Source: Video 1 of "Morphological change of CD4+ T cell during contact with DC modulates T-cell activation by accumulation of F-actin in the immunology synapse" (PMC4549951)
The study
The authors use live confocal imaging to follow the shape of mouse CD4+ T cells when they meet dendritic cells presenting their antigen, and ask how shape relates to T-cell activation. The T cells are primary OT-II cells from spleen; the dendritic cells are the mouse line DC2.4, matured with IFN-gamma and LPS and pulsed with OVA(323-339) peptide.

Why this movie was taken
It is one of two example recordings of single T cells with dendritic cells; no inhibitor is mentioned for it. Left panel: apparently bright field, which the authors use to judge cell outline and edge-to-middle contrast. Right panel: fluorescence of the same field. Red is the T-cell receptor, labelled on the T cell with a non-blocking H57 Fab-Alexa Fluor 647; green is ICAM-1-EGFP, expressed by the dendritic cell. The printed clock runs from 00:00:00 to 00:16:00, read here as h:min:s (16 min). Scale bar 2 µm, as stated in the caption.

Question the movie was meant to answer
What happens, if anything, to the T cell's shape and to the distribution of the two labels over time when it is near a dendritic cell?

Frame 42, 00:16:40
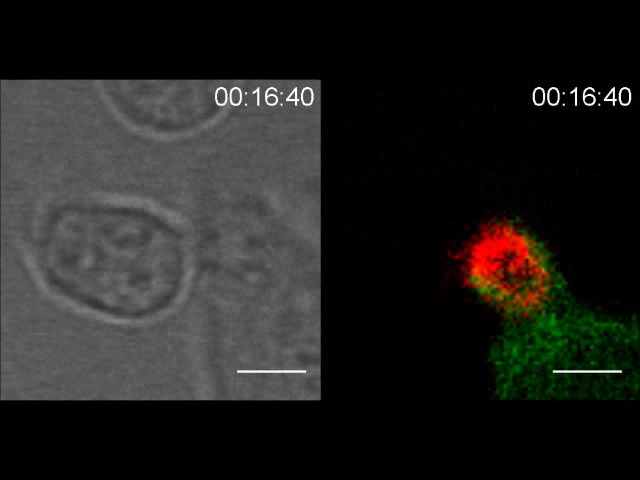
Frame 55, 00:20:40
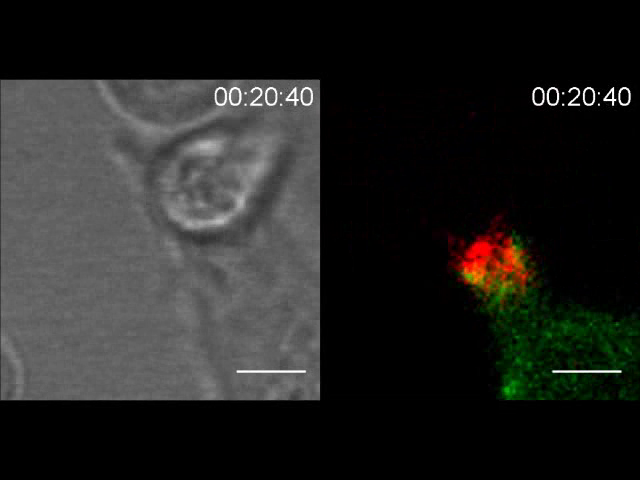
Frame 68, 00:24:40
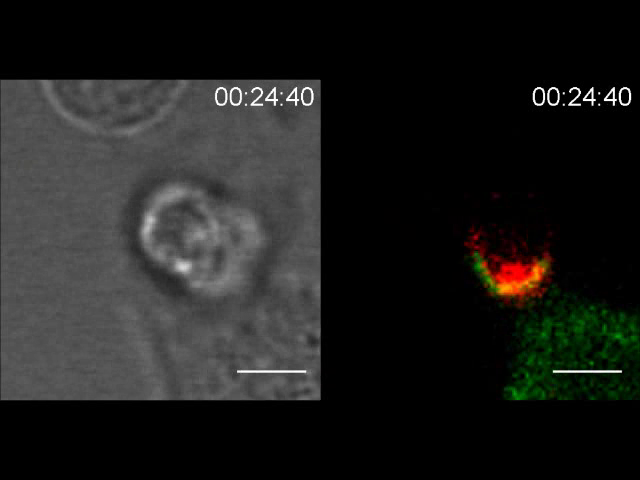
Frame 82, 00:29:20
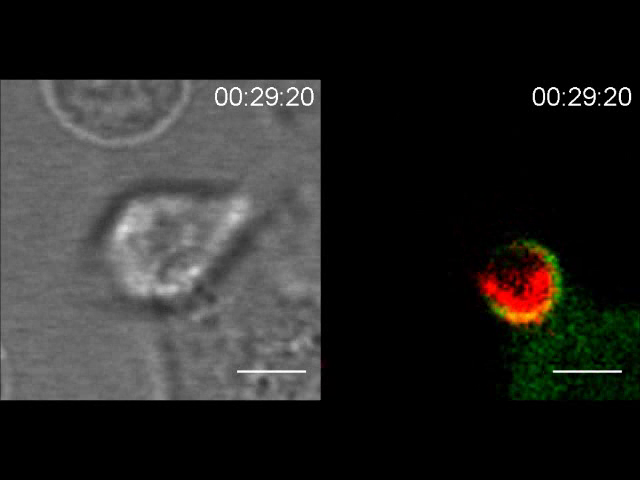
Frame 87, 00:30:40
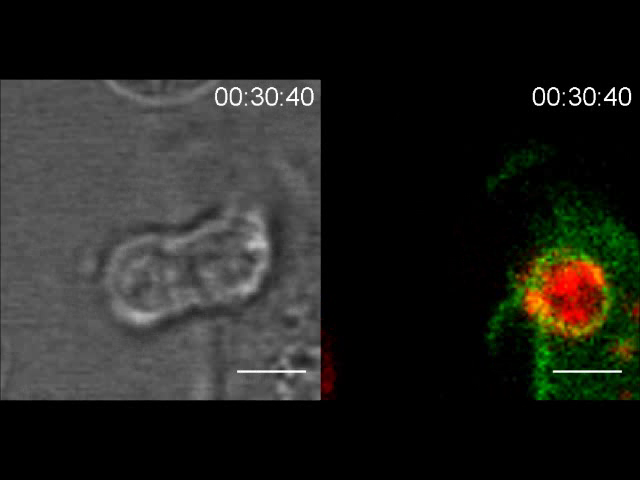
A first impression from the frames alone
The T-cell body keeps moving for about 15 min around a TCR-rich knob that stays with the dendritic cell. Frames show: the body lies to one side at 00:17:20, moves 3-4 µm past the knob by 00:20:40, stretches against the round neighbour at 00:21:20, returns by 00:24:40 and keeps deforming until 00:31:20. The TCR/ICAM-1 patch shifts by little more than field drift. Established: a stop signal with a broad, stable face is the usual picture, while motile contacts (kinapses) normally carry the contact along with the cell. Neither describes a motile body with a stationary receptor-rich knob. Inference: the cell may uncouple adhesion from attempted migration, like a uropod that cannot detach. The body staying within a few µm favours a leash, because a free motile T cell could have left in this time. Severed T-cell membrane is the alternative.

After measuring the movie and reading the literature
T cell sways around a nearly fixed contact
In one T cell, the body swung from side to side for about six minutes and went on changing shape afterwards, while its receptor-rich contact stayed almost fixed on the dendritic cell; the body is probably still joined to that contact, but the film cannot prove it.

A T cell that meets antigen is usually described as stopping on a stable synapse or as crawling and carrying its contact along. The first reader saw something between the two: a body moving for 15 minutes around a receptor-rich knob that stays with the dendritic cell. This rests on one cell.

What cannot be tested comes first. There is no membrane or cytosol dye, no z-stack and no second movie of this class. Whether the body is still joined to the knob after 16:40, and by what, is inferred.

The motion is real but shorter than claimed. With the file put back in clock order, the knob steps 0.16 µm per 40 s, like the dendritic cell's edge, and the body out-steps the knob in 18 of 20 intervals. From 16:40 to 22:40 the corrected body step is 0.85 µm, above marking error. From 22:40 to 30:00 it is 0.44 µm, which marking error alone could produce. The body visibly changes shape in that period. The knob is not perfectly still: it shifts 1.27 µm relative to the dendritic cell.

Connection is likely. At 14:00-16:00 receptor label runs from body to knob, and the cell has a waist and foot. Faint bridges are visible later. The body loses its red outline after 16:40 while another T cell entering the slice shows one, so the body is probably outside the slice. One of my tests failed: red extensions of the knob face the body in only 13 of 21 time points, miss it at 18:40-20:40, and are no longer convincing once autocorrelation is respected. A simple contact beneath a swaying cell therefore fits at least as well as a leash, and severed membrane is not excluded. A stuck uropod is untested.

The paper holds much of this. It says these cells were neither immobile nor round, with contacts over an hour. Fig. 4a shows a body on a narrow foot, and a weaker example is in Fig. 6c; by eye 2 of 9 fixed stills show it. Fig. 1a shows this movie's cell attached over an ICAM-1 ring. All main and supplementary figures were opened; none plots patch against body.

The nearest outside work (PMC5775504) already shows durable contact without arrest in naive T cells, but there the contact roams. What remains new is modest: in one cell the patch stays nearly fixed while the body shifts for about six minutes. It deserves a 3D count, not a new name.

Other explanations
1. Ordinary contact partly under or beside a swaying body, seen in one fixed slice (about 45%; a form of the connected reading). For: overlap from about 22:40, no red on the body, bright body with dark halo suggesting it is off the focal plane, ICAM-1 ring at 26:40-28:00, Fig. 1a 'after'. Against: side-by-side separation at 17:20 and 20:40-21:20.
2. Thin leash or narrow foot (about 30%; the other connected form). For: waist at 14:00-16:00, faint bridges, body never beyond 3.1 µm, Fig. 4a still. Against: no tether resolved after 16:40; red extensions did not follow the body at 18:40-20:40. A stuck uropod is a subtype and cannot be told: no uropod marker or polarity readout. The knob arose from the DC-facing contact, which fits a synapse equally.
3. Severed T-cell membrane left on the DC with the body nearby (about 15%). For: no red on the body, knob stays, extensions fail to follow the body. Against: continuity to 16:00, body returns, Fig. 1a end state.
4. The later body is another T cell (about 8%). For: a jump of about 3.6 µm between 16:00 and 16:40, several neighbours. Against: no other body in view takes the knob; the round neighbour stays separately visible.
5. Drift or splicing (about 2% for the early motion). DC correction leaves the early body step at 0.85 µm. For the late displacement, marking noise is a sufficient explanation.

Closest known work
Nearest: PMC5775504 (Mayya 2018, opened by passages). Naive T cells keep kinapse motility on stimulatory spots for hours; durable interaction needs no stable synapse. Same: durable contact without arrest. Differs: the spot-bound comparison is human CD8 cells on anti-CD3 spots, and the contact roams. Left as new here: in 1 cell, the receptor patch stays nearly fixed while the body shifts for about 6 min.
PMC4549951 (source, opened): same cell; motile elongated T cells with durable contacts, footed shape in a still. Differs: no patch-versus-body comparison found.
PMC7049817 (Kumari 2020, opened by passages): mouse naive CD4 synapses elongate at about 20 min, with polarisation at about 20 min also for BMDC synapses. Differs: the interface itself polarises.
PMC4629691 (review, opened by passages): no anchored-foot case in passages returned.
PMC6748831 (TCR-bearing ectosomes) and PMC8151334 (trogocytosis): abstracts only, precedents for severed membrane.
Remembered leads not found by search: Friedman 2010; uropod-anchored swinging of lymphocytes.

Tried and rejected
Direction of the knob's red extensions: first read as support, withdrawn after the circular-shift test. Body displacement after 22:40: not above simulated marking error. Automatic body masks: failed in 3 frames, merged halo and knob elsewhere. Missing red read as receptor loss from the body: rejected, since the body may be out of the slice and there is no z-data. Tracking across 30:00-30:40: rejected as likely focus change. Knob red total as a receptor count: rejected, up to 16% of its pixels saturate.

